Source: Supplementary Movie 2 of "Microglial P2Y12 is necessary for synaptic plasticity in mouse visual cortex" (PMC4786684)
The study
The authors close one eye of young mice during the visual critical period (monocular deprivation, a standard way to induce ocular dominance plasticity) and ask whether microglia, the resident immune cells of the brain, take part. They examine microglial shape, movement and contacts with synapses, and test the role of the purinergic receptor P2Y12.

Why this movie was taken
It is the deprived example, paired with a movie from a non-deprived mouse. Microglia express GFP (CX3CR1-GFP/+ reporter, P2Y12 intact; shown in greyscale) and were imaged in the living, Avertin-anaesthetised mouse by two-photon microscopy through thinned skull, in layers 1-2 of binocular visual cortex opposite the eye closed 2 days earlier. GFP shows the cell body and its processes. Single panel, 12 frames, one every 5 min over about 1 h; z-stacks were flattened to projections for analysis, so frames are probably projections. No scale bar or clock is visible in the frames supplied.

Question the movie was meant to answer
How do microglial processes behave over minutes after 2 days of monocular deprivation, and does this differ from a non-deprived animal?

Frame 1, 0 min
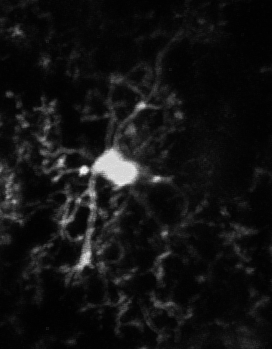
A single microglial cell is surveying its patch of upper visual cortex, and two days after eye closure it is still ramified rather than rounded up or amoeboid. Cytoplasmic GFP fills a compact soma, from which several primary processes leave and divide into fine, crooked branches. The stoutest process runs away from the soma to a thickened end that splits into short twigs, and a compact swelling sits on or beside a process next to the soma. Branches at the edges of the field probably include those of neighbouring microglia. Some arbor branches curve around unlabelled spaces, which could hold neuronal somata, vessels or neuropil; synapses carry no label here.

In other work, microglial somata stay largely in place while actin-driven processes extend and retract over minutes, contacting synapses and sampling the tissue. P2Y12 senses ADP, formed from released ATP, and steers processes toward its source. Deprivation shifts the balance of activity between the two eyes' inputs, so the experiment asks whether microglia respond by changing this surveillance. P2Y12 is intact here, so that pathway is available.

One frame cannot reveal motility: the swellings could be growing tips, branch points, cargo-filled varicosities or overlapping processes in the projection. The next intervals will show which branches turn over.

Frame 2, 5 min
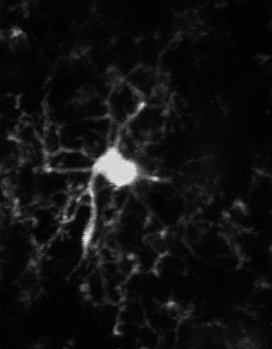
The microglial cell is remodelling its branches while its soma stays put, so surveillance here comes from process motility rather than migration. Beside the soma, the compact swelling is gone; a smooth, straight process now runs from the cell body to a bright node where it meets a crosswise branch. The swelling was therefore probably a transient varicosity on this process, whose cytoplasm spread outward as the branch extended or straightened.

The stoutest process changes the opposite way: its thick part now ends about half a soma width closer to the cell body, and the splayed end has become a single thin taper. That taper still reaches about as far as the earlier twigs did, so the process has lost thickness and side twigs rather than reach. Cytoplasm probably moved back ahead of the tip, through actin remodelling. Its main shaft and several first-order branches persist, so turnover is concentrated distally.

Gain and loss together fit ongoing sampling, with no shared direction that would suggest a single ATP source. Fainter distal branches may simply have shifted in depth, and one interval cannot show an effect of deprivation.

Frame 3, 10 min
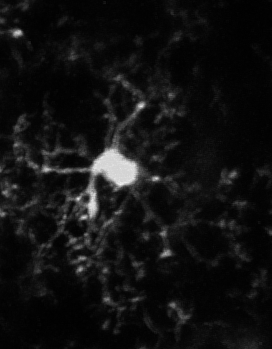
The microglial cell is pulling back its stoutest process for a second interval, which makes this a sustained retraction rather than flicker, and the thin taper has gone too. The thick end now lies most of a soma width closer to the cell body, and the shaft is shorter and broader, as expected if cytoplasm is drawn inward while the actin-supported tip collapses. If the soma is about 10 µm wide, that is roughly 1.2–1.5 µm/min, close to the 1 µm/min reported for microglial processes in spinal cord slices (PMC2857828). The earlier view that turnover is mainly distal needs widening, since this primary shaft is shortening too.

Short, knobbly twigs now lie in and beside the path the shaft vacated, and about half of the area they cover held little GFP 5 min ago. The cell is probably exchanging one thick process for many fine sampling branches, though the twigs could be remnants of the shaft or come from adjacent branches or another depth. The soma and the process beside it hold position, and its node has gained or strengthened an outward branch. Extension and retraction remain local, with no convergence on one site.

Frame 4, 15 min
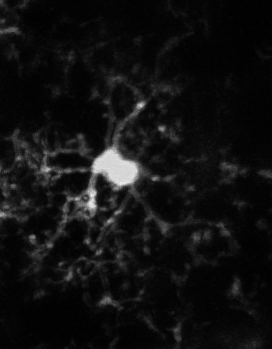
The microglial cell has nearly stopped withdrawing its stoutest process and is now rebuilding its end. The tip has moved little, but the smooth club has opened sideways into a perforated web joined to a neighbouring branch. Actin-driven membrane spreading and fusion or overlap with side twigs could both produce this. In the web, a small dark ring with a GFP-positive core now sits where a wider unlabelled gap lay between shaft and twig, so the cell has probably pushed a twig or fold into that gap. A vacuole or phagosome is possible, but engulfment cannot be shown without a cargo label.

Most knobbly twigs beyond this end have already gone or been reshaped into thin loops, so they were brief probes rather than lasting replacements for the thick process. On the opposite side of the arbor, one branch has lost its bright terminal, while its fork has broadened and a side arm has become continuous, suggesting cytoplasm was redirected. The soma remains fixed, and surveillance still shows no common target.

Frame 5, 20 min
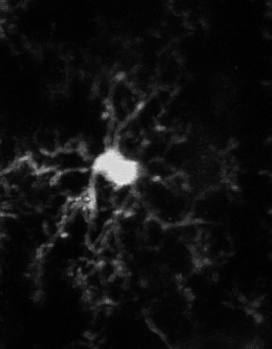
The microglial cell is redistributing its stoutest process into finer branches while the soma holds still. The blunt club has slimmed into a taper, and a thin process now curves from it toward a neighbouring branch, with which it meets or overlaps. The side branch leaving the web reaches farther from the soma, so cytoplasm has probably flowed into it as actin-driven growth replaced the earlier retraction.

The small ring persists, and its GFP-positive core has brightened by roughly half as the dark rim filled in. The cell's own cytoplasm is therefore entering the gap, which fits a folded or looped twig better than unlabelled cargo.

Beside the soma, the node has lost its crosswise link and the process now continues outward as a zigzag branch, with a thicker side twig. Across the arbor, the fork's link to the soma has faded, its terminal is gone and a faint new arm rises from its branch, though depth shifts could contribute. Gains and losses still share no target.

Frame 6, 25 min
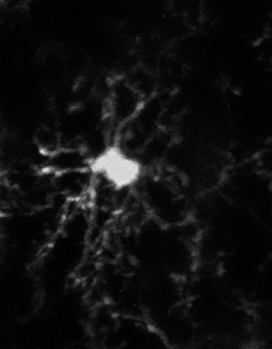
The microglial cell is now re-extending where it earlier withdrew. The blunt club has thinned and lengthened, and the thin process that curved toward a neighbouring branch continues past that crossing to a small tuft of twigs. If the soma is about 10 µm wide, the new reach is several µm in 5 min, similar to the earlier retraction rate, so cytoplasm has probably drained from the club into an actin-driven tip. The small ring has lost its bright core and blurred into varicosities around a partial dark arc. Its core was thus probably a passing twig or fold, while the gap between shaft and side branch remains.

The zigzag branch beside the soma does the reverse: its outer stretch is gone and the remaining stump ends in a bright swelling, as if cytoplasm pooled during withdrawal. The branch next to it has also gained a swollen tip. Across the arbor, one straight terminal is lost while a descending arm becomes more continuous. The soma stays anchored, and growth and withdrawal still share no target.

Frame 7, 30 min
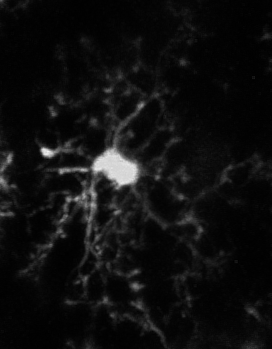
The microglial cell is pooling cytoplasm in one branch tip beside the soma while the neighbouring branch empties its own. The first tip has swollen into a compact bulb, slightly closer to the soma, and the loop beyond it has shrunk to a faint thread, so this branch is probably withdrawing. In other work, bulbous microglial endings also form at contacts with neuronal elements or as phagocytic cups, but no target is labelled here and no cup is resolved. The adjacent stump has lost its swelling and keeps a smooth shaft with a faint, thin outer end, so its swelling was transient, like the one at the start.

Elsewhere, a broad, soft-edged process on the far side of the soma has broken into scattered fine twigs, and the descending arm that had become more continuous is thinner, with a hooked upper end. Some of this could be a depth shift. A long process below the soma is smoother and better defined. The soma stays put, and turnover remains branch-specific, without convergence.

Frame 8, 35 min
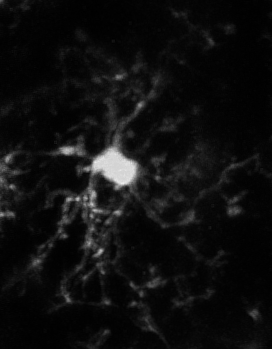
The microglial cell is withdrawing both neighbouring branches beside its soma, one almost completely. The smooth stump has collapsed to a short, forked stub; if the soma is about 10 µm wide, its bright shaft lost roughly 4–5 µm in 5 min, near the earlier retraction rate. The bulb on the adjacent branch has moved about half a soma width inward and become elongated, which supports withdrawal and makes a cup fixed on a target less likely. Yet a thin thread now runs outward from it toward GFP-positive processes, probably a neighbouring microglia's, so its tip may be re-extending or trailing a tether as cytoplasm retreats.

The long process below the soma has changed from smooth to knobbly, and a short crosspiece bridges or overlaps the gap to an oblique branch. Cytoplasm has probably redistributed into varicosities and side twigs, although depth shifts could add to this. Across the arbor, a looped terminal has gone. The soma stays anchored, and these changes still share no target.

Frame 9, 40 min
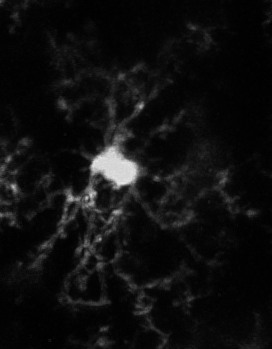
The microglial cell has completed withdrawal of the two branches beside its soma. The bulb and forked stub are gone, leaving faint, short spikes and a barely visible arc where the outward thread ran. That favours a trailing tether over a re-extending tip. If the soma is about 10 µm wide and the bulb was drawn back into it, the bulb covered roughly 5–6 µm in 5 min, about 1 µm/min. The soma's GFP is near saturation, so arrival of that cytoplasm cannot be seen, and some of the dimming could reflect a depth shift.

Withdrawal there is offset elsewhere. A nearby lower branch has a broader node, and faint twigs reach from its side arm toward the vacated space, while a process on the opposite pole of the soma has become more continuous into its distal tuft. Across the arbor, one branch has lost most of its long straight terminal, and a knobbly arm now descends from its bend, probably rerouted growth.

The small ring near the lower node, back since the previous interval, now has a brighter GFP-positive core. A folded twig or vesicle could produce it, and no cargo is labelled. The soma remains fixed, and the arbor still shows no convergence on one target.

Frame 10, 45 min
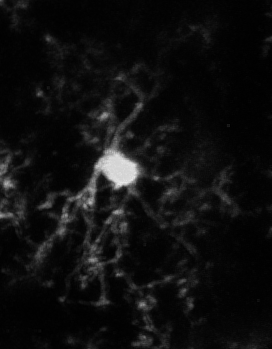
The microglial cell is putting cytoplasm into the process next to the two it withdrew, instead of regrowing them. The spikes left by those branches are gone, and the soma's shoulder on that side has drawn in by about 1 µm, if the soma is about 10 µm wide, and now runs smoothly into a thicker primary process. Beyond the node, the side arm that was thin and faint has brightened and shortened to a club-shaped tip, perhaps fed by the retracted cytoplasm. The faint twigs I read as reaching toward the vacated space have mostly faded, so that patch is nearly unsurveyed in this projection. The small ring has opened into a mesh as its core dimmed, which again fits a folded twig better than a lasting vesicle.

At the opposite pole, one process has smoothed and forked while its partner has faded, with new varicose twigs beside it. Far below the soma, tufts have thickened near the edge of the field, though they could belong to a neighbour. Across the arbor, a hooked terminal has broken up as a straighter branch extends past its bend, and a far terminal is lost. The soma stays anchored, and the new growth points in several directions.

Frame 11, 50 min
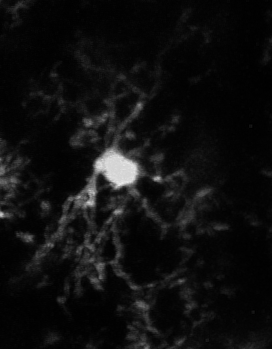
The microglial cell has lost the stalk of its side arm, so that arm, present in changing form for about 20 min, is no longer a continuous route into this tissue. If the soma is about 10 µm wide, roughly 4–5 µm of stalk vanished beside the node in 5 min, near the earlier retraction rates. A rounded GFP patch remains where the club had been, so the stalk may have thinned or left the projected depth rather than carried the club back. The parent process has become a broader perforated web feeding two closely aligned strands. The soma's shoulder is slightly brighter, but its outline has hardly moved.

Below the soma, a footed terminal has retracted while the adjacent process has become smooth and continuous into a lateral branch. Across the arbor, one branch has lost its outer stretch as a thicker segment appears nearby. At the opposite pole, the faded partner process is continuous again, and a looped twig borders the vacated patch, which still lacks a clear branch. The soma stays anchored, with no shared target.

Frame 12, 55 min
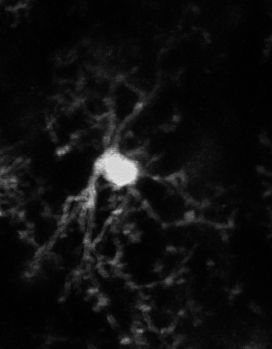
The microglial cell has reorganised the side of its arbor facing the unlabelled gap below the soma. A branch that ended in a short fork and a diffuse oblique strand now runs sideways into a thin, beaded process with a splayed tip, while the oblique strand has largely disappeared. If the soma is about 10 µm wide, the new course extends roughly 9 µm beyond the stretch it shares with the old branch. A separate fragment already lay along that course 5 min earlier, so the cell probably joined or realigned existing segments, or they came into the projected depth, with only part of the gain from tip growth. GFP tufts now appear inside the gap as the upper part of its bordering process fades; the cell may be probing in, though their connection is unresolved.

The perforated web has condensed into a smoother trunk with only a faint trace of the ring. The looped twig beside the vacated patch is mostly gone. In that patch, a short bright GFP fragment has appeared along the line of one withdrawn branch, without a visible link to the soma. It could be a returning tip, an out-of-plane segment or a neighbour's process.

Over 55 min the soma stayed anchored while branches turned over without a common target. Whether deprivation altered that requires measurement against the non-deprived movie.

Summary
The microglial cell surveyed upper visual cortex by remodelling its branches around a stationary soma. From 0 to 15 min the thick part of its stoutest process shortened by a little over one soma width, about 0.8 µm/min if the soma is about 10 µm wide, and its end opened into a web. By 30 min a thin shaft had re-extended along the same course. Two neighbouring branches beside the soma took the opposite path: swellings formed at both tips by 25 min, one grew into a bulb at 30 min, and both branches withdrew by 40 min. Neither had clearly regrown by 55 min, although an isolated fragment then lay along one of the lost courses. A side arm nearby, present in changing form from about 25 min, ended in a club at 45 min and lost its stalk at 50 min.

The paired process at the opposite pole, the fork below the soma and the base of the stoutest process persisted while distal twigs turned over, so the cell kept a partial scaffold and varied what it sampled. The two lost branches show that even processes arising at the soma can go. Actin remodelling probably drove this, with cytoplasm moving between shafts and tips, though neither was labelled directly. Branch changes shared no target, which gives no sign of a single ATP source. Tufts thickened far below the soma from 45 min, but at the field's edge, where a neighbour could own them.

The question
The movie answers the question partly. After two days of deprivation this cell stayed ramified, and its processes extended and withdrew within minutes. Withdrawal is clearest from 0 to 15 min and 30 to 40 min, renewed extension from 15 to 30 min, and the soma stays put throughout. Terminals that vanished between single frames are weaker evidence, because depth shifts and overlap in the projection could mimic turnover. GFP outside the soma also fell by about a fifth over the first 25 min, and a persisting trunk dimmed too, so some early losses of faint branches may not be withdrawal.

The paired non-deprived movie shows no obvious difference. With equal fractions of the arbor area counted as labelled, area gained plus lost per 5 min, relative to area that stayed, averages 0.97 here and 1.09 there; a stricter cut gives 1.39 and 1.28, reversing the order. About 30–38% of the starting labelled area persists in most frames of both. One cell per condition, without scale bars, cannot settle an effect of deprivation; that needs many cells and animals. In other work, prolonged darkness made visual cortex microglia less motile (PMC2970556), but that is a different deprivation. The movie also cannot show synaptic contacts or test P2Y12, since synapses are unlabelled and the receptor is intact. Blocking P2Y12 elsewhere left baseline surveillance unchanged (PMC5783715), so ordinary motility here does not report on it.

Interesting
First, a small GFP ring with a bright core occupies nearly the same place on the lower trunk at 15–20 and 35–40 min, blurs between, and leaves traces at 50 min. From 0 to 10 min that place was already an unlabelled gap between the shaft and its side branches. The cell may repeatedly push a twig into a standing gap, or wrap a fixed structure. Confidence is low. Labelled synapses or dendrites, a lysosomal marker and unprojected stacks would test this.

Second, the cell seems to reuse routes. From a persistent fork below the soma, a lateral arm visible at 15 and 20 min follows a different course at 30 and 40 min, then runs near its original path at 55 min; the late fragment on a withdrawn branch's course may be another case. Tissue architecture or local cues could guide this. Confidence is low to moderate, since one fork was followed; longer imaging with labelled neuropil, compared against randomised paths, would test it.

Third, the soma's two-lobed bright profile becomes rounder between 40 and 45 min and stays so, with a dimmer shoulder leading into a thicker primary process. Cytoplasm may have moved into that process. Confidence is low because the soma appears saturated and may have shifted in depth; unsaturated volumetric imaging with a membrane label would test it.

